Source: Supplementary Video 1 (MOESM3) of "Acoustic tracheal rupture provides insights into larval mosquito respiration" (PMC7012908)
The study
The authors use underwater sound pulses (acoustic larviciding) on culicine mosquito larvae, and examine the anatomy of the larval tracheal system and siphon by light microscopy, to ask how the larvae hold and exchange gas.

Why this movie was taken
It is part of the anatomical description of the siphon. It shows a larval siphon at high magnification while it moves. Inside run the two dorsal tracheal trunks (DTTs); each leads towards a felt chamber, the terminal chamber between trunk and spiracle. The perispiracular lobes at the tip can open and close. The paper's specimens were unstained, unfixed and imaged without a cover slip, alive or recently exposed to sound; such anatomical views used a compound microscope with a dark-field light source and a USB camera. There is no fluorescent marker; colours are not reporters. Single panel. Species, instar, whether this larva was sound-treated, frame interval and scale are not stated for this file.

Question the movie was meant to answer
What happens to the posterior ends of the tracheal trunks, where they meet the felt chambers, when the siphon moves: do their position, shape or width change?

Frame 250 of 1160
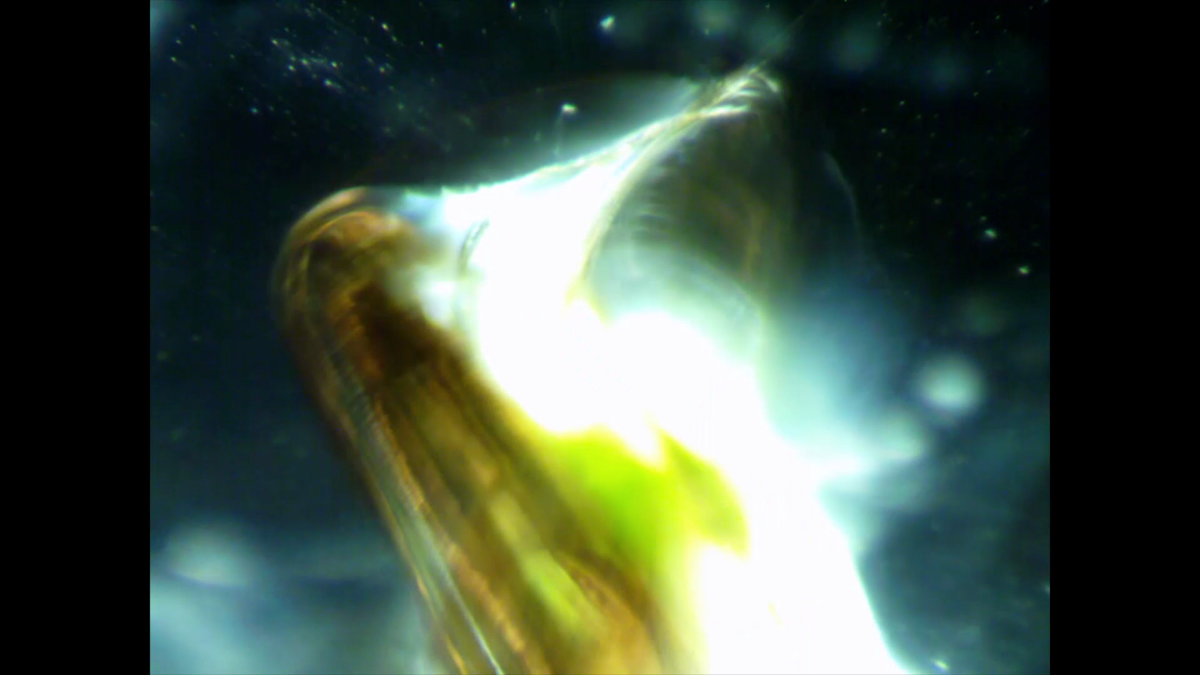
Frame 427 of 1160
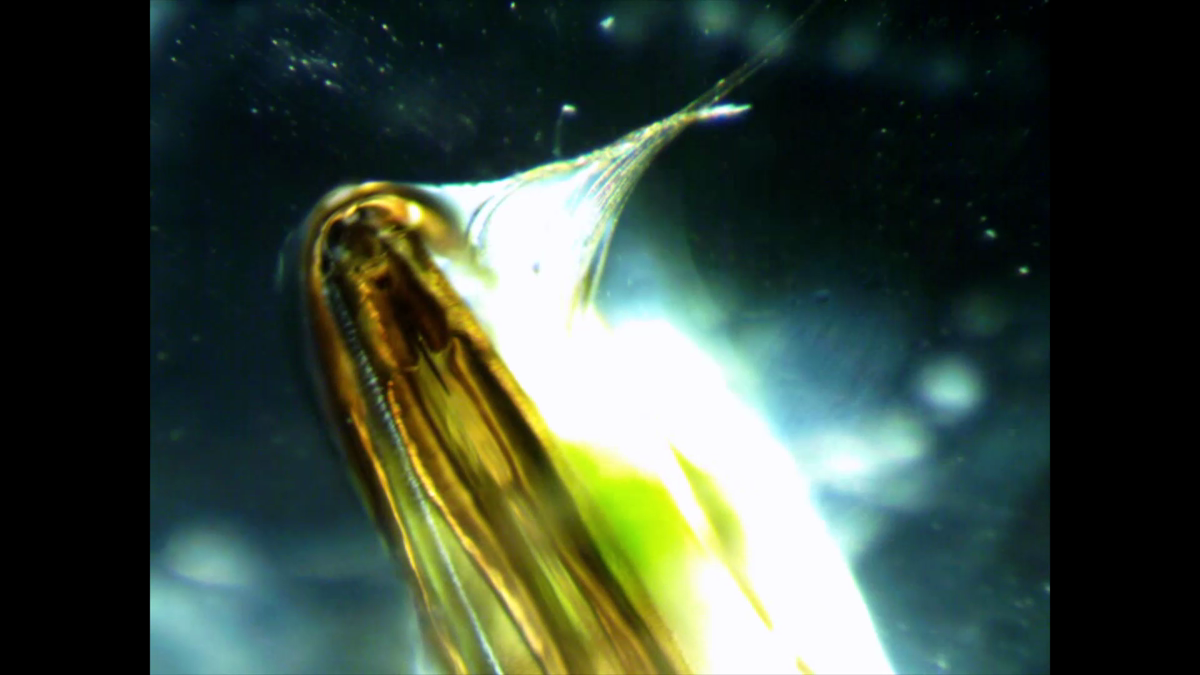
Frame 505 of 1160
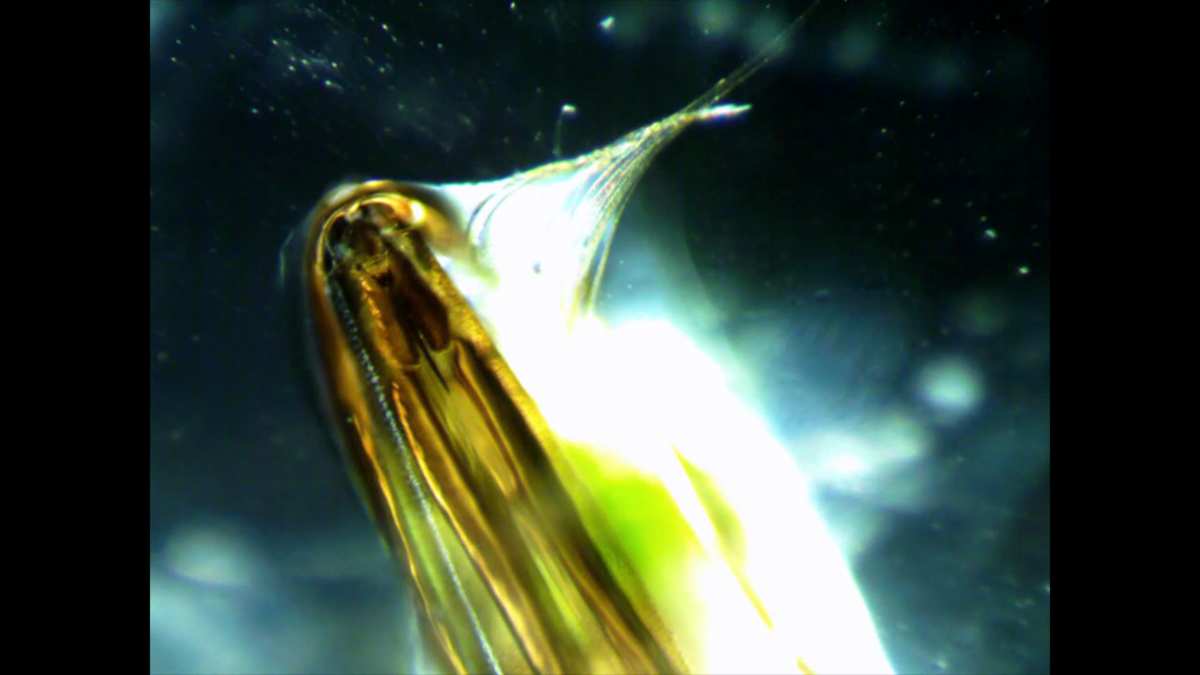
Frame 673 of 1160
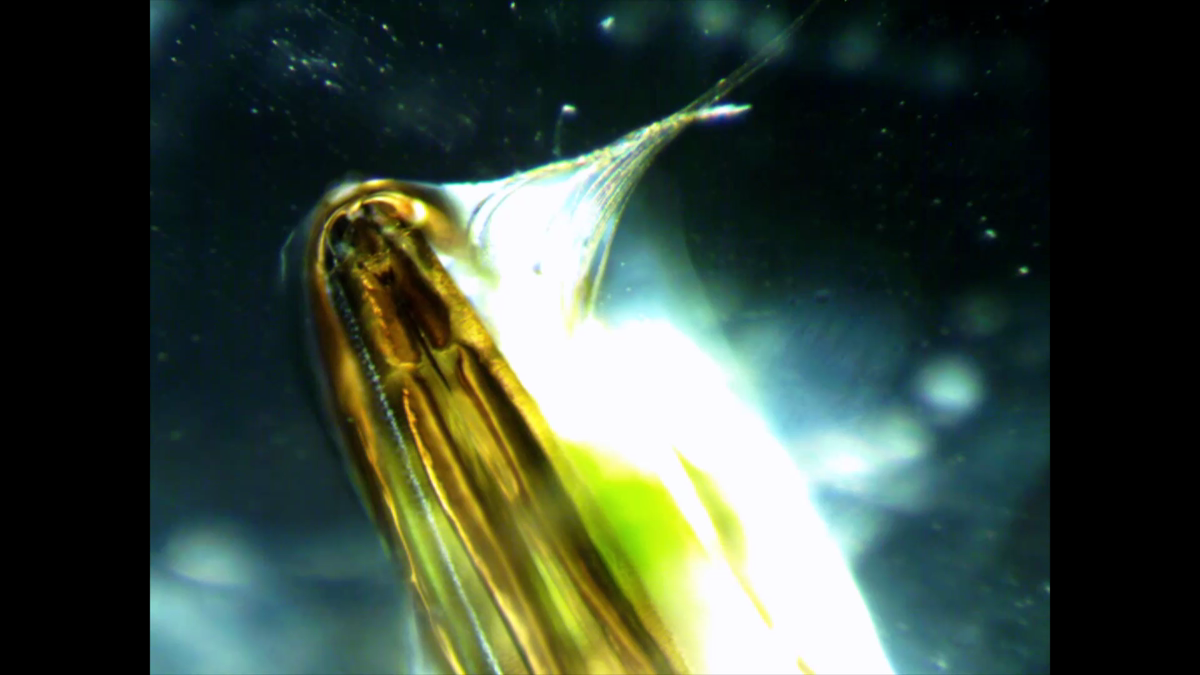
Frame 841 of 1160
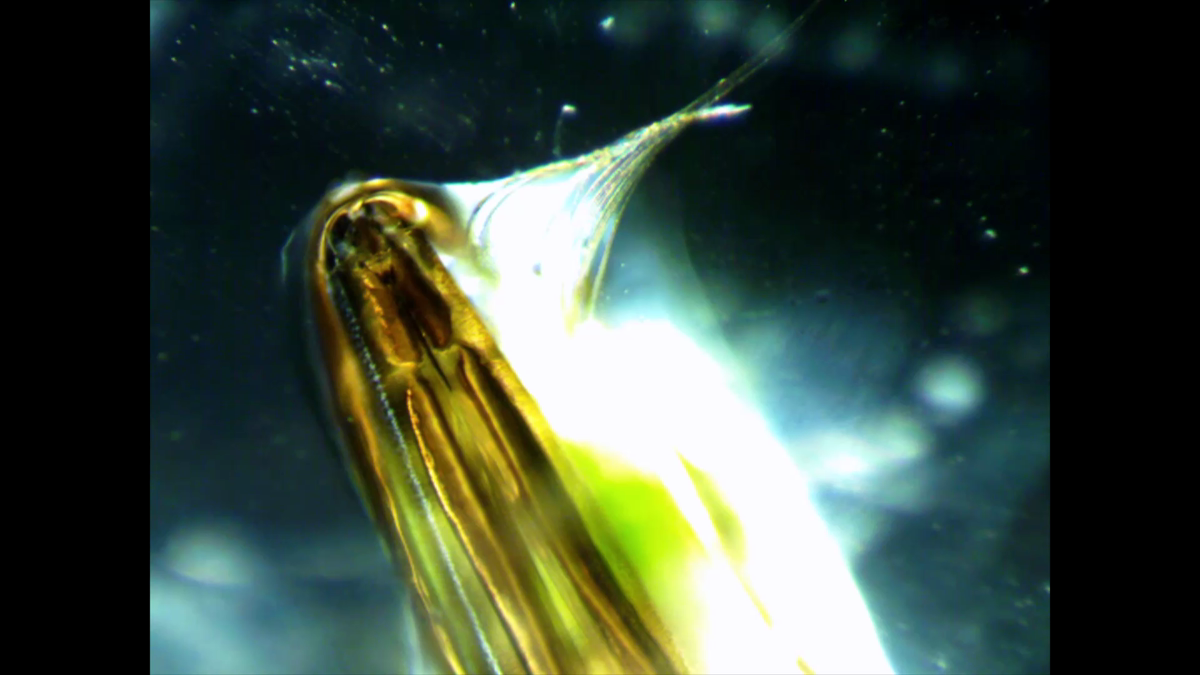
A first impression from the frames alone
The trunk ends slide telescopically away from fixed felt chambers after the siphon has stopped swinging. Seen: after the swing both trunk ends move toward the siphon base while chambers, siphon wall and banded strand keep their relative places. The slide slows and stops with no clear narrowing of the trunks. Known: taenidia let a trachea lengthen and bend while resisting collapse. Inference: the junction acts as a compliant, extensible neck that uncouples a mobile trunk from a fixed terminal chamber. It could protect the spiracular end from strain, or change the gas path there when the siphon flexes. The cause (body pull, haemolymph pressure or passive relaxation) is not resolved.

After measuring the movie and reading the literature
Air tube ends slide inside mosquito larva siphon
In one recorded episode in one larva, the rear ends of both main air tubes slid back inside the breathing siphon after it swung, while the end chambers stayed with the siphon tip; the paper already reports such movement from this video, but calls it sideways and folding motion and does not measure it.

A mosquito larva carries air in two trunks that run up the siphon and end at felt chambers near the tip. The first reader saw the trunk ends move away from the chambers after a swing.

First, what is missing. There is one episode in one larva, with no repeat, focus stack, killed-larva control or clock; the other movie cannot show the junction. On the right, the straight-line distance between trunk end and chamber base grew only 13%, since the trunk slides past beside it; only the left shows plain separation, 38%. Right trunk width could not be measured, and the left chamber base itself shows about 4 px of poorly matched motion. So separation on both sides, and stretching, are not shown.

What remains: the file is a slow series of still exposures, nine distinct ones after the swing being usable from 501. Against twelve siphon landmarks (residual 0.7-1.6 px), 2 of 2 trunk ends move towards the siphon base, by 16.8 px (left) and 15.2 px (right). Resampling landmarks gives 15.5-18.2 and 13.9-16.8 px; omitting chamber or strand landmarks changes little. A coarser repeat gives 16.6 and 11 px. The slide begins at the 505 change, not at 427, and is over 90% complete by 831, while the siphon still drifts slowly. The left end also moves about 10 px to the midline.

Left trunk width does not fall in coordinates moving with the trunk, but falls at a fixed siphon level near the end, 17.3 to 15.0 px, as a sliding tapered tube would give. Focus is unlikely: sharpness is flat after 591 while motion goes on. Pitch would need a 92 px depth offset at 10 degrees; unlikely, not fully excluded. Slight roll is visible and may add lateral motion.

Seen, then: trunks shift while chambers stay with the tip. Untested: whether the link stretches, unfolds or slides from beside the chamber; the cause; any protective or gas-path role.

The source paper published this file as 'Tracheal Occlusion (TO)lateral motion during siphon movement' and says that the trunks move laterally, 'including folding into the FC', without change in circumference. Thus the main content is already reported. All five figures and the supplement pages with images show no motion data. The axial direction, size and slow settling are the only additions, from a single episode; no closer paper was found. Timed repeat flexions with focus stacks would settle it.

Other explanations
1. Pitch of the siphon (parallax). For: affine axial compression about 1-2% over the series, and the 501 stage is slightly less sharp. Against: 16 px needs a depth offset of 92 px for 10 deg tilt or 184 px for 5 deg between parts that join and look sharp together; tip-chamber and tip-strand distances are constant. About 10% as the main cause; not fully excluded without a stack.
2. Roll. For: outlines move 3-6 px against the strand and the left trunk moves 10 px laterally. Against: cannot give 15 px axial shift. About 50% that it adds to the lateral part, 3% as the cause of the axial slide.
3. Focus change. For: sharpness rises between 501 and 591 (4.3 to 5.4). Against: flat after 591 while the ends move 12 px (left) and 9 px (right) more. About 3% as the cause; may add to the first step.
4. Edited or spliced stills. Against: changes are ordered and smooth on a fixed background. About 2%.
5. Injury (overlaps with the best explanation): sound treatment of this larva is not stated, and Fig 1 shows torn trunks in treated larvae. Against: trunk outlines in the movie look intact. About 10% that a weakened junction explains the mobility.

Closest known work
PMC7012908 (opened): nearest, same movie; states lateral movement, folding into the felt chamber and unchanged width. Left as new: the axial direction and size, chambers staying with the tip, and slow settling, in one episode. PMC5316934 (opened at keyword passages): Aedes togoi siphon lobes and spiracle by micro-CT and high-speed video; trunk joins spiracle, but the passages describe moving lobes, not trunk movement. PMC5890275 (keyword search in the paper): no match for felt chamber, tracheal trunk, retract or muscle. PMC5007674 (abstract only): cricket air sacs change shape in breathing; different structure. Keilin, Tate and Vincent, cited by the source for the felt chamber, was not available to read; older anatomy may already describe the junction.

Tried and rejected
Tracking of strand points 3 and 4, trL_3, spearMid at 421 and wallR jumped between repeats or slid along smooth edges and was not used. The coarse repeat aliased on the banded strand in early stills and was ambiguous along smooth trunk edges. Right trunk width failed. The right trunk-to-chamber distance changed only 13%, so separation on both sides is not claimed. The 249 still is blurred; 249 and 337 were not tracked. No true rate: exposure interval unknown. Searches on siphon junction, tracheal stretch and sliding found no closer paper.

